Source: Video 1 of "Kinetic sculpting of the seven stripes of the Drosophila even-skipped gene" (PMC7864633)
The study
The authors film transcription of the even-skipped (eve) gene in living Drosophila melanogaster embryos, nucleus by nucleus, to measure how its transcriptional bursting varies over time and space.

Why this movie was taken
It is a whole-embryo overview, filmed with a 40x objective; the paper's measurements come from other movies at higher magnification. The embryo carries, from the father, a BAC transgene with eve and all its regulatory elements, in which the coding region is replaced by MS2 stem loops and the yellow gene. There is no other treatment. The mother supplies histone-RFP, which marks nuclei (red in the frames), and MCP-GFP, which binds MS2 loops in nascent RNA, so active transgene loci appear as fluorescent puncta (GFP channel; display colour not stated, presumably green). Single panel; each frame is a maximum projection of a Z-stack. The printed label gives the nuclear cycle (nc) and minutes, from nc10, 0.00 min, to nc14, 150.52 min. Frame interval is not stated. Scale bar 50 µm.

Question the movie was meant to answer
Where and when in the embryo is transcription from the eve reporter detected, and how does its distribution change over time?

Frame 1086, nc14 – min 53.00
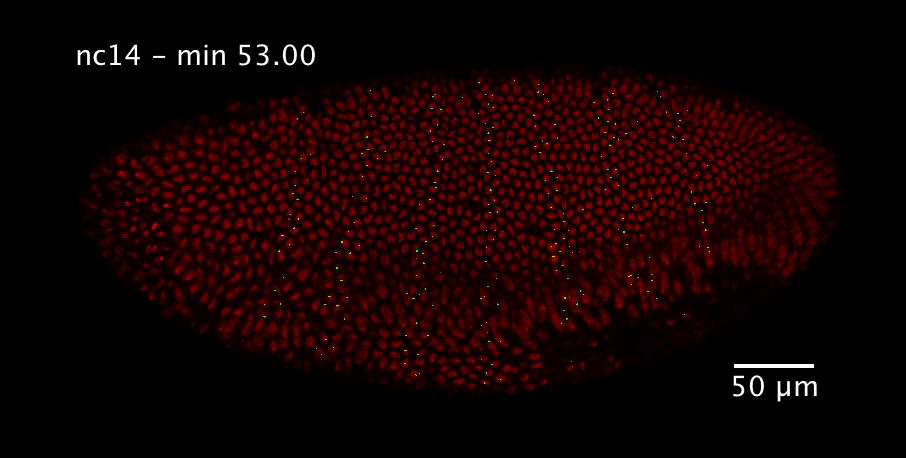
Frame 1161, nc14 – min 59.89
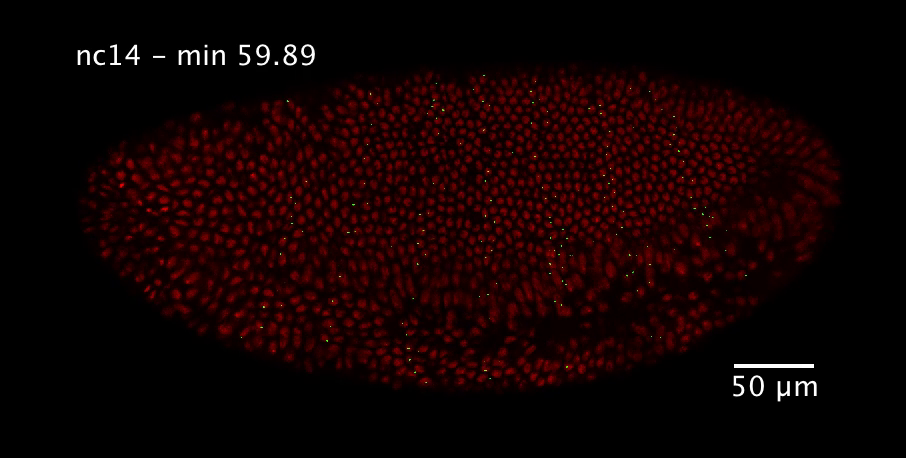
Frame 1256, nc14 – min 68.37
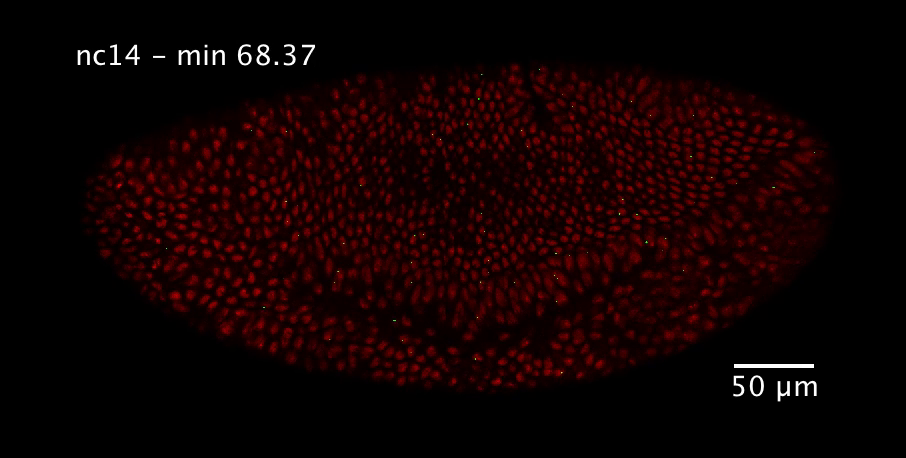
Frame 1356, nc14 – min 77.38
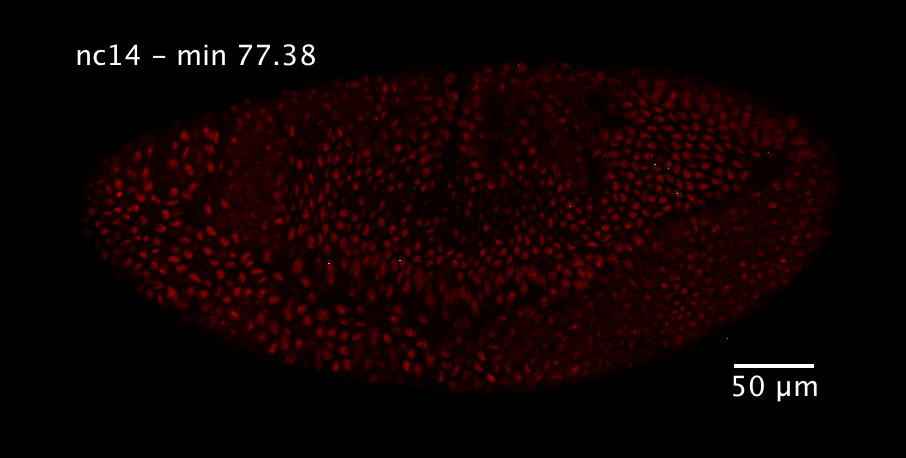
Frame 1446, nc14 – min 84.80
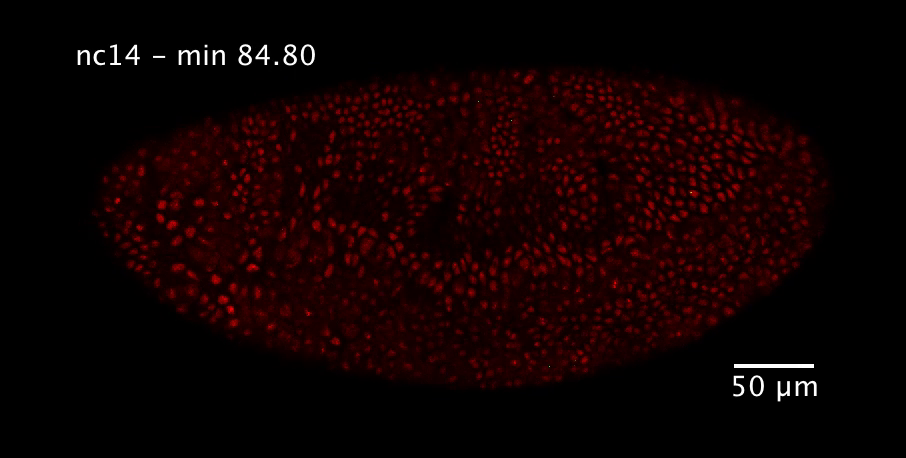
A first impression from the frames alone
No cephalic furrow is apparent in an embryo that otherwise seems to gastrulate. Seen: between about 45 and 85 min of nc14 the embryo opens a ventral gap and two dorsal clefts, but no deep transverse cleft appears near stripe 1. That region instead carries a continuous nuclear sheet, then a hazy transverse band (about 73-78 min). Established: a cephalic furrow normally forms near eve stripe 1 at gastrulation onset and needs Eve and Buttonhead; embryos without it have been reported to show extra head-trunk buckling. The notes never comment on this absence. Inference: mounting compression, light damage or a local patterning defect may have blocked it, making this an accidental test of where tissue strain goes instead. Eve dosage is a less likely cause because the transgene lacks eve coding sequence, although its enhancers could titrate factors.

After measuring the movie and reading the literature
No head furrow seen on one fly embryo's flank
In one filmed fly embryo, the fold that normally separates head from trunk never opens on the visible side although other gastrulation movements proceed; the cause, and whether it opened elsewhere, could not be tested.

Three tests this claim needs could not be run: reslicing the Z-stack at stripe 1, a sibling embryo with a visible cephalic furrow, and a comparison of mounting or light. The claim is therefore limited to the visible flank of one embryo.

At the start of gastrulation a fly embryo normally folds in a deep transverse furrow beside eve stripe 1, taking in about five columns of cells (PMC12527943). On this flank that is not seen. All seven eve stripes can be counted. The ventral gap opens at 43-46 min and posterior tissue later stretches along the long axis. From 40 to 62 min the nuclei around stripe 1 run parallel in kymographs, spacing stays within 0.89-1.09 in 9 of 9 intervals, and a tracked patch widens from 140 to 148 px.

Some measurements cut the other way. The spacing measure failed to register the anterior dorsal fold, which is plainly visible, so it is not proof by itself; the darkness index does register it. The dorsal edge beside stripe 1 dims by about a third by 58 min, more than its neighbours, so a weak dorsal furrow that never reached the flank is possible. Dorsal head tissue shortens strongly after 62 min, and dark patches appear behind stripe 1 at 84-90 min; either could be late buckling.

The anterior dorsal fold, near stripes 3-4, grows far down the flank and is still open at 150 min. A deeper anterior dorsal fold is reported in some btd-knockdown embryos with altered head divisions. That strain was diverted here is a guess; no normal embryo shows how long this fold should last.

The cause is untested. Reporter stripe 1 is normally placed and the cross does not alter endogenous eve, which makes a patterning fault less likely, though Eve and Buttonhead protein were not seen. Glue, a coverslip and long scanning make a technical cause the leading guess. Against it, other folds form under the same conditions and early bright clumps are not confined to the head.

All five companion movies containing stripe 1 end at about 50 min with no open cleft, too early to serve as repeat or control. The passages of the source paper read do not mention the furrow, and Figure 2 stops at 37.3 min. Its measurements come from other movies.

Verdict: an absence seen in 1 of 1 embryo on one flank, of a kind already explained in mutants, probably technical. Deciding tests: the raw Z-stack, and siblings with a membrane marker, compressed and uncompressed, at low and high light.

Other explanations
(a) Furrow hidden or off-view, or only at the dorsal edge. FOR: dorsal-edge dimming beside stripe 1; no reslices; row spacing also missed the dorsal fold. AGAINST: a furrow spanning the flank should pull surface nuclei together, and kymographs and the tracked box show no convergence. About 17%.
(b) Delayed furrow or late buckling at 75-90 min. FOR: dark patches just behind stripe 1 at 84-90 min, stripe-zone index 0.43 at 84-88 min, late dorsal head shortening. AGAINST a true furrow: patches are broad, transient and follow mitosis. About 10%.
(c) Genetic lesion or abnormal Eve/Btd in this embryo or stock. FOR: resembles published eve1-KO embryos. AGAINST: endogenous eve is not altered in the cross and the BAC line is viable when homozygous; stripes look normal. Eve and Btd protein not imaged. About 15%.
(d) Titration by extra eve enhancers. No direct evidence; the same BAC serves as an eve genomic rescue construct elsewhere. About 3%.
(e) Wrong landmark or AP direction. AGAINST: seven stripes counted. Under 3%.

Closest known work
Nearest: PMC12527943 (opened; excerpts). eve1-KO, btd mutants and optogenetic block give no cephalic furrow and fully penetrant head-trunk buckling; in btd RNAi embryos with Insc over-expression, 6 of 13 had shallower buckling, often with smaller bucklings or a deeper anterior dorsal fold, or both. Same: furrow missing, deep anterior dorsal fold. Differs: here no sharp buckle resolved, no planned perturbation, n=1, nuclei only. Its eve1-KO work starts from the same BAC, CH322-103K22.
PMC12527948 (opened; excerpts): btd and eve mutants form variable, shallow, short-lived ectopic folds about 20 min after gastrulation, needing mitotic domains and germ-band extension. Same: furrow absent, late dark patches at a similar time. Differs: mutants, light sheet, membrane marker.
PMC4846315 and PMC9187723 appeared in searches and were not opened.
Left as new: only one unreported instance in an embryo with no planned mutation. No paper on mounting- or light-induced loss turned up, which is not proof of absence.

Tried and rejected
Raw nuclear counts in a fixed box fell at stripe 1 and not in the control, which looked like furrow uptake; tracked boxes fall equally and the stripe-1 area does not shrink, so rejected. The hazy 70-81 min band as a hidden furrow: rejected as it begins about 25 min late and lies anterior to stripe 1 over diffuse or mitotic-looking chromatin. The mid-body cleft as a displaced cephalic furrow: rejected, as it starts dorsally at about 66 min near stripes 3-4 with a posterior partner. Row spacing as sole proof of no folding: rejected, because it missed the anterior dorsal fold. Early clump counts as a damage measure: rejected, because the threshold also picks up the scale bar and ordinary nuclei. Delayed anterior ventral furrow: not pursued, since view angle could explain it.

